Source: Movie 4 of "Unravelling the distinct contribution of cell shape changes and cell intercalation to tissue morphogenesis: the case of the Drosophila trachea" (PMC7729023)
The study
The authors image the dorsal branches of the tracheal system in Drosophila embryos. During normal development, these branches extend towards the dorsal midline in response to FGF (Bnl/Btl) signalling at their tips, while their cells change shape and exchange positions (intercalate). The authors alter single genes in the tracheal cells to ask how these two behaviours relate and what each contributes to the branch.

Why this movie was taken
It shows a dorsal branch in a living embryo whose tracheal cells express a constitutively active form of Diaphanous (Dia-CA), a formin that nucleates and elongates actin filaments, under the btl-Gal4 driver. The tracheal cells also carry MoeGFP (btl::MoeGFP; grey), which reports F-actin. A separate movie shows the control. Single panel, one channel, each frame a projection of a confocal Z-stack; orientation is not labelled. Frames are 30 s apart; the printed clock (hh:mm:ss) runs from 00:00:30 to 01:40:00. Scale bar 10 µm.

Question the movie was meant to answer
Where is actin in the cells of the branch, how does it change over time, and what do the cells and the branch do when Diaphanous is constitutively active?

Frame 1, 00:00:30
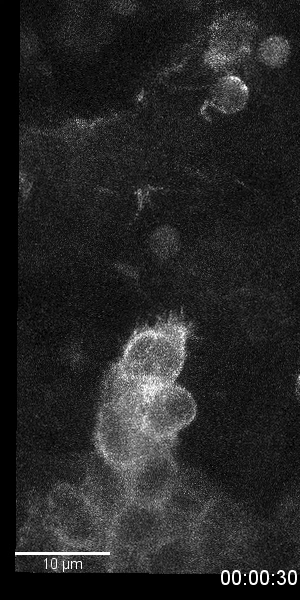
A dorsal branch is a small group of tracheal cells that stays joined to the main trachea while its tip cells crawl toward the dorsal midline. In normal embryos, FGF (Bnl) from cells ahead activates the receptor Btl, and the tip cells respond with actin-rich protrusions and pull on the stalk. The stalk cells elongate and slide past one another, changing from a side-by-side to an end-to-end arrangement. Here constitutively active Diaphanous should drive unbranched actin assembly without its usual regulation; in other work a Diaphanous lacking its autoinhibitory domain gathers at the apical side of tracheal cells (PMC3707080).

The branch is still a short, compact bud. MoeGFP outlines the cortex of each cell, and the leading cell already has polarity: a fringe of short spikes, only about 2 µm long, points away from the stalk, presumably dorsally. The cells behind are rounded, one bulging sideways, rather than stretched along the branch. In the study's apparent control, a branch of similar length is already a smooth column with flat sides and filopodia several micrometres long, so the rounding is probably an effect of active Diaphanous, perhaps through a stiff, contractile cortex. F-actin is also concentrated where these cells meet, probably at their junctions or apical surfaces. The isolated round cell far ahead, with an actin-rich cap and a short process, is not part of the branch; it may be a hemocyte.

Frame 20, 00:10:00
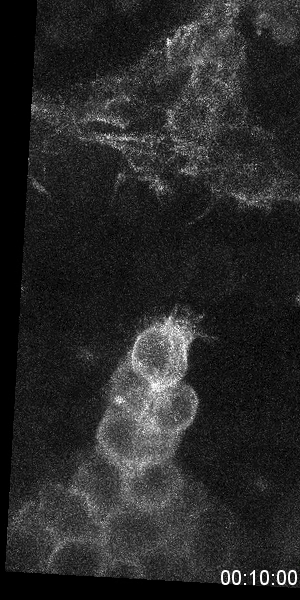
The leading cell keeps remodelling its actin but gains almost no ground: over about 10 minutes its tip stays nearly the same distance from the stalk base. Its broad fringe first gathers into a tapered, MoeGFP-rich cap, then spreads into spikes again, one reaching sideways about 3 µm. Protrusions therefore still form and turn over with active Diaphanous, and they remain biased to the front, so FGF guidance probably still polarises this cell. What seems missing so far is conversion of protrusion into advance, perhaps through weak adhesion or a stiff cortex, though 10 minutes is short.

Behind it, the cells stay rounded and side by side, with the bulging cell still in place, so no intercalation has begun. Actin persists at their contacts, and bright spots appear on one flank of the second tier, possibly local protrusions or cortical patches.

Far ahead, thin, spread cells with shifting spikes come into view; they may be amnioserosa or hemocytes, not branch cells.

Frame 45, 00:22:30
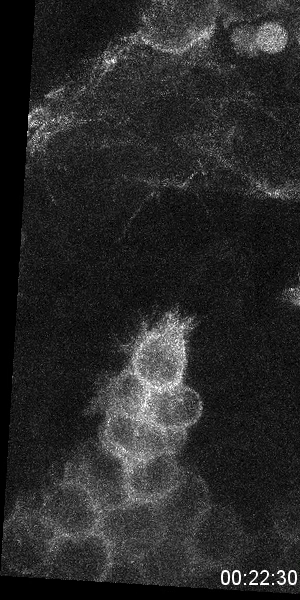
Protrusive activity is no longer confined to the leading cell. The second-tier cell on the flank opposite the bulging cell puts out a fine spike by about 14 min, and both flanks look spiky by 16 to 18 min. By 22:30 that second-tier cell keeps a broad, ragged fringe pointing sideways, near where the bright MoeGFP spots lay earlier, which favours local protrusion for those spots. Protrusion behind the front is not peculiar to active Diaphanous, because cells on the flanks of the apparent control branch also send out side filopodia, and longer ones. The difference here is rather that the protruding cells are rounded and their spikes are short.

The leading cell rebuilds its front spikes every few minutes and is now teardrop-shaped, with dense actin ahead of a rounded body. Its front still makes no clear net advance. The followers remain rounded and paired, so little pull is probably reaching the stalk to draw them into single file.

Far ahead, the spread cells keep reshaping their edges and thin processes, without contacting the branch.

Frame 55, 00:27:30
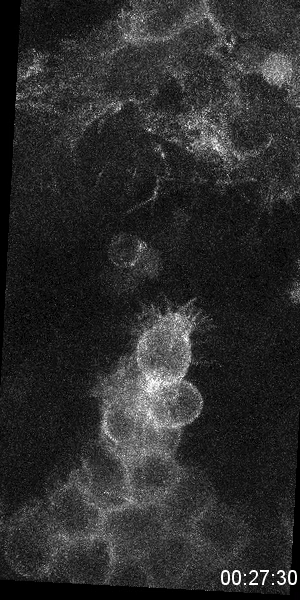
The leading cell rebuilds its protrusions but still does not advance. Its body is rounder, and by 27:30 the dense actin cap has opened into a fan of short, separate spikes around the front, while that front stays about the same distance from the stalk base. Unbranched actin bundles are therefore being made and lost without visibly pulling the cell forward, which further suggests weak grip or poor coupling to contraction.

The bulging follower also rounds up. MoeGFP remains strong where it meets the leading cell and its neighbour, more than twice as bright as in the stalk base, much as it has been since the start. This steady enrichment fits junctional or apical actin, perhaps with myosin tension, although overlapping cells in the projection could add to it. The opposite follower keeps its sideways fringe, and the stalk stays paired.

A pair of small round cells enters from one side and moves into the space ahead within about 4 minutes, then slows. They are probably hemocytes, not branch cells. Further ahead, an actin patch builds in the spread cells from about 26 min, perhaps a contractile pulse.

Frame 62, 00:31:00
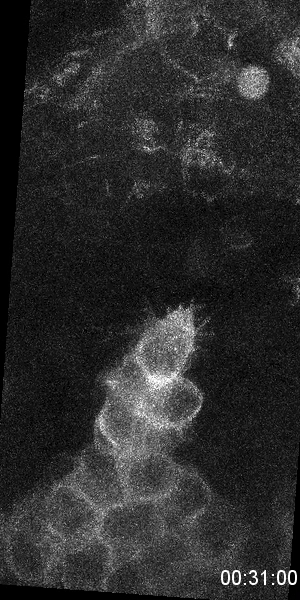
The leading cell swings its protrusive activity to one side without gaining ground. Its fan of spikes gathers into an off-centre cap from about 28 min, and by 31:00 the round body has stretched into a tapered cone leaning away from the fringed follower. Its tip is no farther from the stalk, so this is a change of shape, not a step forward. MoeGFP stays strong where it meets the followers, suggesting a durable actin-rich contact.

The fringed follower's broad edge narrows to a point by 29:30, holds a brief, bright actin spot at 30:00, then keeps only a small spike. Its protrusion is probably collapsing or being rebuilt. The bulging cell and paired stalk show no intercalation.

The two small round cells cross the space ahead of the tip by about 29:30 and fade on its far side, one still faintly outlined at 31:00, fitting mobile hemocytes that also move out of focus. In the spread cells, the actin patch condenses into a band at 28:00 and loosens within 30 s, supporting a contractile pulse; later dimming may be a focus shift.

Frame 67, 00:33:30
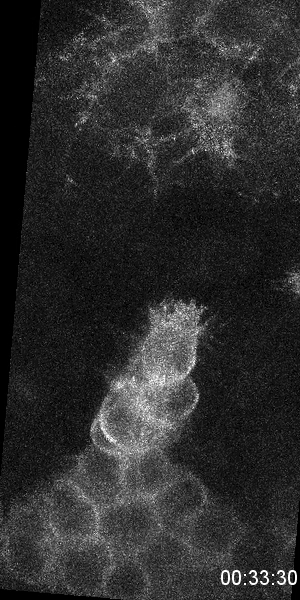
The leading cell broadens its front without gaining clear ground. The tapered cone seen at 31:00 becomes, by about 32:30, a blunt, nearly square front crowned with many short, separate spikes, and it keeps that form at 33:30. Active Diaphanous therefore still permits rapid rebuilding of actin protrusions, but they do not yet pull the branch forward.

MoeGFP stays more than twice as bright where the leading cell meets its followers as in the stalk base, so that contact is stable while the front is remodelled. The lower follower on the fringed side already had a crescent of cortical actin along its outer edge; this brightens by roughly a fifth to a quarter from 31:30, and a second cell outline shows just outside it. These cells probably overlap in depth, an arrangement that is not intercalation into single file.

Far ahead, actin condenses into a star-like focus by 32:00, then spreads. A round cell body drifts toward it and blurs into it, so this focus may be a hemocyte's lamella rather than a contractile pulse.

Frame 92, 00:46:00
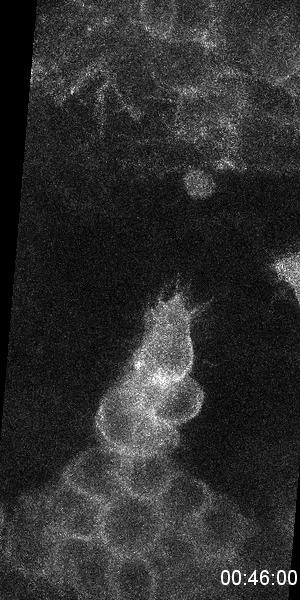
The leading cell now makes its first modest gain, but by stretching rather than stepping forward. From about 39:30 its front lies roughly 2 µm farther from the stalk, while its rear stays against the followers, so a blunt cell becomes a longer, tapered one. Spikes also lengthen and separate, with a sideways one from 35:30 and two parallel ones at 39:30. They reach only about 2 to 3 µm, well short of the filopodia in the apparent control, so nothing here shows active Diaphanous lengthening them, although in other fly cells it makes long, stable filopodia (PMC3992947). Some grip or pressure at the front may now be reaching the cell body.

The followers do not follow: the bulging cell becomes rounder, and the pair stays side by side. MoeGFP remains strong where they meet the leading cell. Tension may be held there, but no intercalation results.

The small round cell leaves the spread cells by 39:30, comes close to the tip at 42:00, then turns back, fitting a hemocyte. Because the broad actin patch remains after it departs, that patch is probably not this cell's lamella, as I suggested.

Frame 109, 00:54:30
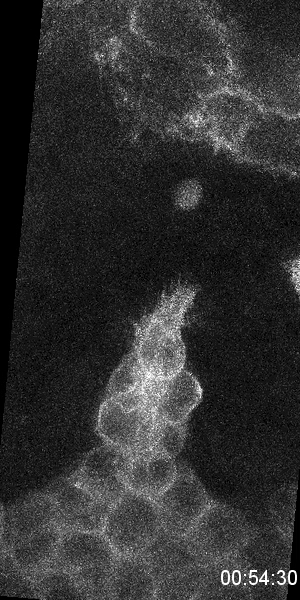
The leading cell pulls its protrusive front into a narrow actin-rich extension while its body rounds up behind, so it changes shape again without clear advance. The tapered front of 46:00 becomes a slim neck tipped with spikes by 53:00 to 54:30, and its distance from the stalk base barely changes. The front probably grips or stiffens locally, but too little force reaches the bulk of the cell. Fine sideways spikes appear on the leading cell around 50:30 to 53:00, and a few follow on the bulging side, so protrusion is still not restricted to the tip.

The stalk begins to unfold from its compact cluster. The fringed follower becomes distinct between the leading cell and the cell below, and on the bulging side a lower follower emerges beneath the bulging cell, clearly outlined by 54:30. The followers now form two side-by-side pairs, with partners offset by less than 2 µm along the branch, so overlap has resolved but the pairing remains. MoeGFP now runs along the branch core, perhaps marking apical junctions.

Far ahead, continuous boundaries now outline the spread cells, favouring amnioserosa. The likely hemocyte touches their edge, then moves away.

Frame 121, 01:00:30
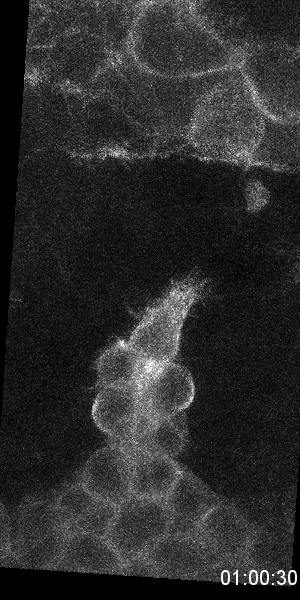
The fringed follower now reaches forward, then loses its extension. By 58:30 it forms a tall, spiky-edged sheet alongside the leading cell; at 59:30 MoeGFP condenses into a bright spot at its forward corner, and by 01:00:30 the spot fades as the cell rounds up. As at 30:00, bundles are probably being gathered and retracted, perhaps with myosin.

Despite that retraction, the stalk cells begin to move out of register. The two lower followers, side by side at 54:30, become offset along the branch by about 3 µm, and the upper pair separates similarly. This is a first sign of rearrangement toward single file, in cells that stay round, although contacts and junctions are not resolved well enough to call it completed intercalation.

The leading cell briefly forks at its tip at 56:30, then sharpens. By 01:00:30 its rounded body has become a wedge continuous with the neck, so some force may now reach the body, though the tip gains less than 1 µm.

MoeGFP stays strong where these cells meet and forms crescents on the outer surfaces of the round followers, consistent with cortical tension.

Far ahead, a sharp actin-rich edge appears within a minute across the spread cells, probably partly a focus change. The likely hemocyte shifts sideways along it.

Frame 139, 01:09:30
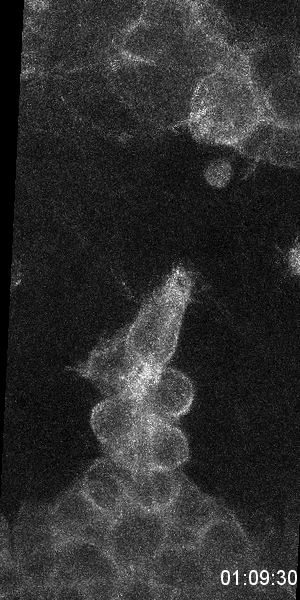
The fringed follower builds its largest protrusion so far, but aims it sideways rather than along the branch. It is angular at 01:02:00, sprouts lateral spikes by 01:05:00 and spreads a ragged sheet away from the stalk by 01:08:00. By 01:09:30 that sheet tapers to a pointed spike, with part of the cell lying against the leading cell's flank. Active Diaphanous may let actin assemble where guidance does not focus it; a sideways protrusion would not help draw the stalk forward.

The leading cell rounds up behind its neck at 01:02:00, then lengthens and swings back into line with the branch, while side spikes appear around 01:08:00. Its tip moves almost 3 µm farther from the stalk base. Part of this is its own stretching, but the bulging follower also moves about 1 µm from the base, so the stalk itself is now lengthening.

The stalk is a zigzag of rounded cells around a persistent MoeGFP-rich core, with the lower followers still about 3 µm out of register. Each cell keeps its bead shape, so the branch is lengthening without the stalk cells elongating; high cortical tension remains plausible.

The likely hemocyte passes along the presumed amnioserosa edge and turns back without reaching the tip.

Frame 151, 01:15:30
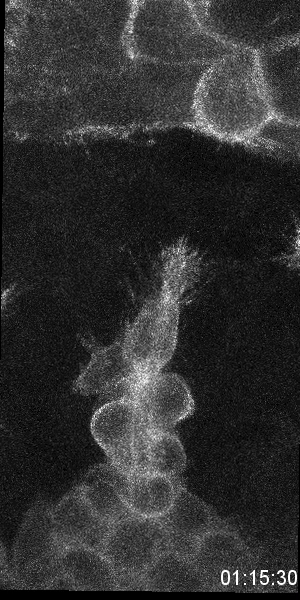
The leading cell's actin-rich front now lies about 3.5 µm farther from the stalk base, while its rear stays anchored to the stalk, so it again elongates rather than pulling the branch. Most of this gain appears in a single step between 01:11:00 and 01:11:30, when the whole view changes abruptly, so a shift of focus or an unrecorded pause may exaggerate its speed. The tip opens from a narrow cap into a brush of separate short spikes, with more along its neck, consistent with active Diaphanous supporting many unbranched bundles.

The fringed follower shortens its sideways spike by 01:11:30, then rebuilds a sheet that forks by 01:14:30, one prong pointing forward. Its protrusions remain poorly focused.

The other followers stay rounded and keep the staggered positions they have gained, with little further rearrangement. The thin MoeGFP lines along the stalk core become sharper from about 01:13:30, strengthening the case for apical junctions.

The likely hemocyte rests against the presumed amnioserosa edge, then disappears by 01:15:30, perhaps beneath it. A spiky, actin-rich structure beside the branch may be a neighbouring branch's tip.

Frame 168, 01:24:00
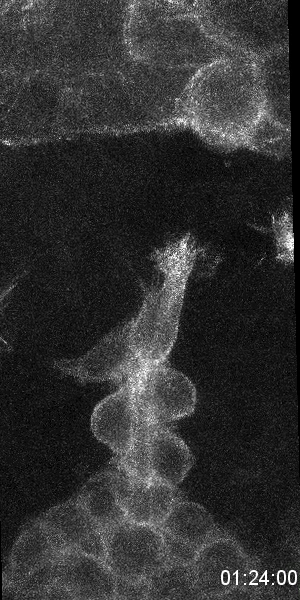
The leading cell consolidates its protrusion while the stalk behind it lengthens. The separate tip spikes and side spikes along the neck give way, by 01:21:00 to 01:24:00, to a dense actin-rich cap on a longer, smoother neck. The tip moves little more than 1 µm from the stalk base, and nearly all of this comes from the stalk, because the bulging follower moves away from the base by a similar amount. Active Diaphanous probably keeps supplying filaments that are rebuilt faster than they are turned into traction.

The fringed follower loses its forward prong by 01:17:00 and becomes a sheet drawn into a sideways point, briefly blunter at 01:21:00. It still works across the branch axis.

The lower followers slide farther out of register, to about 4 µm, bulging from the MoeGFP-rich core like beads, so cells that once lay side by side now sit almost one per level. An actin spot forms briefly at a notch in the bulging follower's rear edge around 01:20:00. Outer crescents dim by 01:24:00 although the cells stay round, so my link between those crescents and cortical tension is weaker.

The spiky structure beside the branch extends long filaments toward it from about 01:22:30, and thin fibres appear on the opposite side, fitting neighbouring branch tips.

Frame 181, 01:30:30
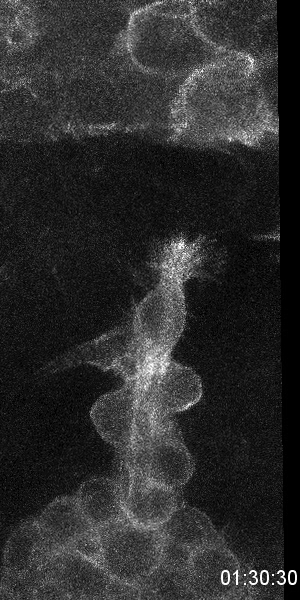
The leading cell again turns actin assembly into shape change rather than travel. Its dense cap opens into a brush of fine spikes by 01:30:30, while its body becomes a distinct oval behind a narrower neck; the tip gains almost nothing on the stalk base. The cap, like earlier ones, is temporary, so active Diaphanous does not lock actin into one structure.

The fringed follower shortens its sideways point by 01:26:00, raises a brief forward spike at 01:27:30, then from 01:28:30 draws out a long, thin sideways process. Its growth is still misdirected, although its body now lies about 4 µm ahead of the bulging follower that once lay beside it.

MoeGFP stays bright where these cells meet, and its core lines now run almost to the stalk base, fitting apical junctions. The two followers on the bulging side sit slightly farther apart along this core, and the lower pair is now more than 4 µm out of register. The round cells are therefore still unpairing along the branch, which looks like rearrangement toward single file without cell elongation, though the persistent pair of core lines does not show that junctions have been remodelled.

A faint filament reaches from the presumed amnioserosa edge toward the branch around 01:27:30 to 01:28:30, then is lost without contact. The neighbouring tip mostly leaves view, partly because the field shifts.

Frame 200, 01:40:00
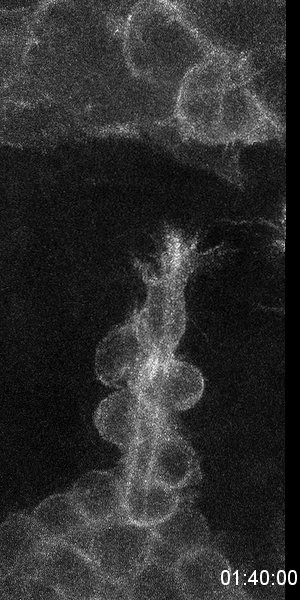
The fringed follower abandons its sideways protrusion and rounds up. Its long process becomes blunt and ragged by 01:33:30, then shortens to a thin thread, probably a retraction fibre, at 01:37:00; by 01:40:00 the cell is another bead beside the core. Even its largest protrusions were therefore reversible.

The leading cell's oval body stretches into a column, and spikes reappear along its neck, but its tip gains almost nothing on the stalk base. A fine filament curves between this tip and the returning neighbouring tip, almost bridging them by 01:38:30; its owner and any true contact are unclear.

MoeGFP runs as two parallel lines along the stalk, fitting apical junctions. The followers are still round, but each now occupies its own level, spaced about 3.5 to 5 µm apart on alternating sides. Over 100 minutes the branch has lengthened from about 17 to 29 µm, roughly two-thirds of the gain in the apparent control, whose stalk cells stretch into a smooth, narrower column and whose filopodia reach the presumed amnioserosa edge. Active Diaphanous therefore most clearly blocks stalk-cell elongation and slows the branch, while cells still move from paired toward single-file order; whether their junctions intercalate is not shown.

A faint, pointed sheet grows from the presumed amnioserosa edge, perhaps the hidden hemocyte re-emerging.

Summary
A dorsal branch normally extends when FGF-guided tip cells crawl forward and pull, while stalk cells stretch and intercalate into single file. With active Diaphanous, the leading cell kept front-biased spikes throughout, rebuilding them within minutes as short fans, caps or brushes. Its front gained nothing for about 33 minutes, then advanced in steps, including an apparent jump near 01:11 that a break in the recording may exaggerate.

From the stalk base to the tip, the branch grew from about 17 to 29 µm, most of it after 00:54:30. Roughly 6 to 7 µm came from the leading cell becoming a column and 4 to 5 µm from the stalk behind it.

The stalk cells stayed round throughout but changed position. At 00:54:30 they formed two side-by-side pairs, with partners less than 2 µm out of register; by 01:40:00 each sat at its own level, 3.5 to 5 µm from the next, alternating sides around an actin-rich core. One follower protruded sideways, most strongly from 01:08:00 to about 01:30:30, then rounded up by 01:40:00.

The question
MoeGFP marks the cell cortex, the leading cell's spikes and neck, the contact between leading cell and followers, and two lines along the stalk core (00:00:30, 00:54:30, 01:15:30, 01:40:00). Tip actin turns over rapidly, and cortical crescents come and go. The contact stays steadily bright, more than twice the stalk base, and the core lines sharpen from about 01:13:30. The leading cell elongates, one follower protrudes off-axis, and the branch lengthens while its stalk cells unpair.

In the study's other MoeGFP movie, apparently the control, the branch grows by about 17 µm in 100 minutes, with smooth, stretched stalk cells, a stalk narrowing from about 8 to 5 µm, and filopodia of 5 to 8 µm, some on its flanks. By comparison, active Diaphanous prevents stalk-cell elongation, gives shorter spikes and slows extension to about two-thirds; side protrusions and core lines are not peculiar to it. Slower migration despite protrusion has a precedent in hemocytes expressing active Diaphanous (PMC3992947). This rests on one branch per condition, perhaps not exactly stage-matched. The stalk cells move toward single file, but without a junction marker in this branch, completed intercalation is neither shown nor excluded. Traction, myosin and cortical stiffness were not measured, so those explanations remain guesses.

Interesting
1. The followers shift from pairs to one cell per level without elongating, suggesting that rearrangement does not need cell stretching. The change in order is clear; its link to junction remodelling is uncertain, since two core lines persist. A junction marker such as E-cadherin in this genotype would show whether paired lines resolve into single ones.

2. The followers bulge outward while staying attached to a narrow core with two MoeGFP lines about 2 µm apart (01:40:00). The lines may be apical junctions flanking a lumen: similar lines occur in the apparent control, and the study's two-channel movies show a junction-like marker along the core. An apical identity is likely, but the cause of the bulging is uncertain. Lumen markers, then laser cuts of cortex and core, would test both.

3. One follower repeatedly builds and loses sideways sheets, with a brief actin spot at 00:30:00 and again at 00:59:30, before it narrows or rounds up. Failed attempts to become a tip cell, or myosin-driven retraction, could explain this. The cycling is clear; the cause is uncertain. Myosin and FGF-signalling reporters, or active Diaphanous in single follower cells, would help.

4. Near 01:38:30 a fine filament almost joins this tip to a probable neighbouring branch. It could be exploratory contact or a chance crossing; confidence is low. Two-colour mosaic labelling with full Z-stacks would identify its owner and any contact.

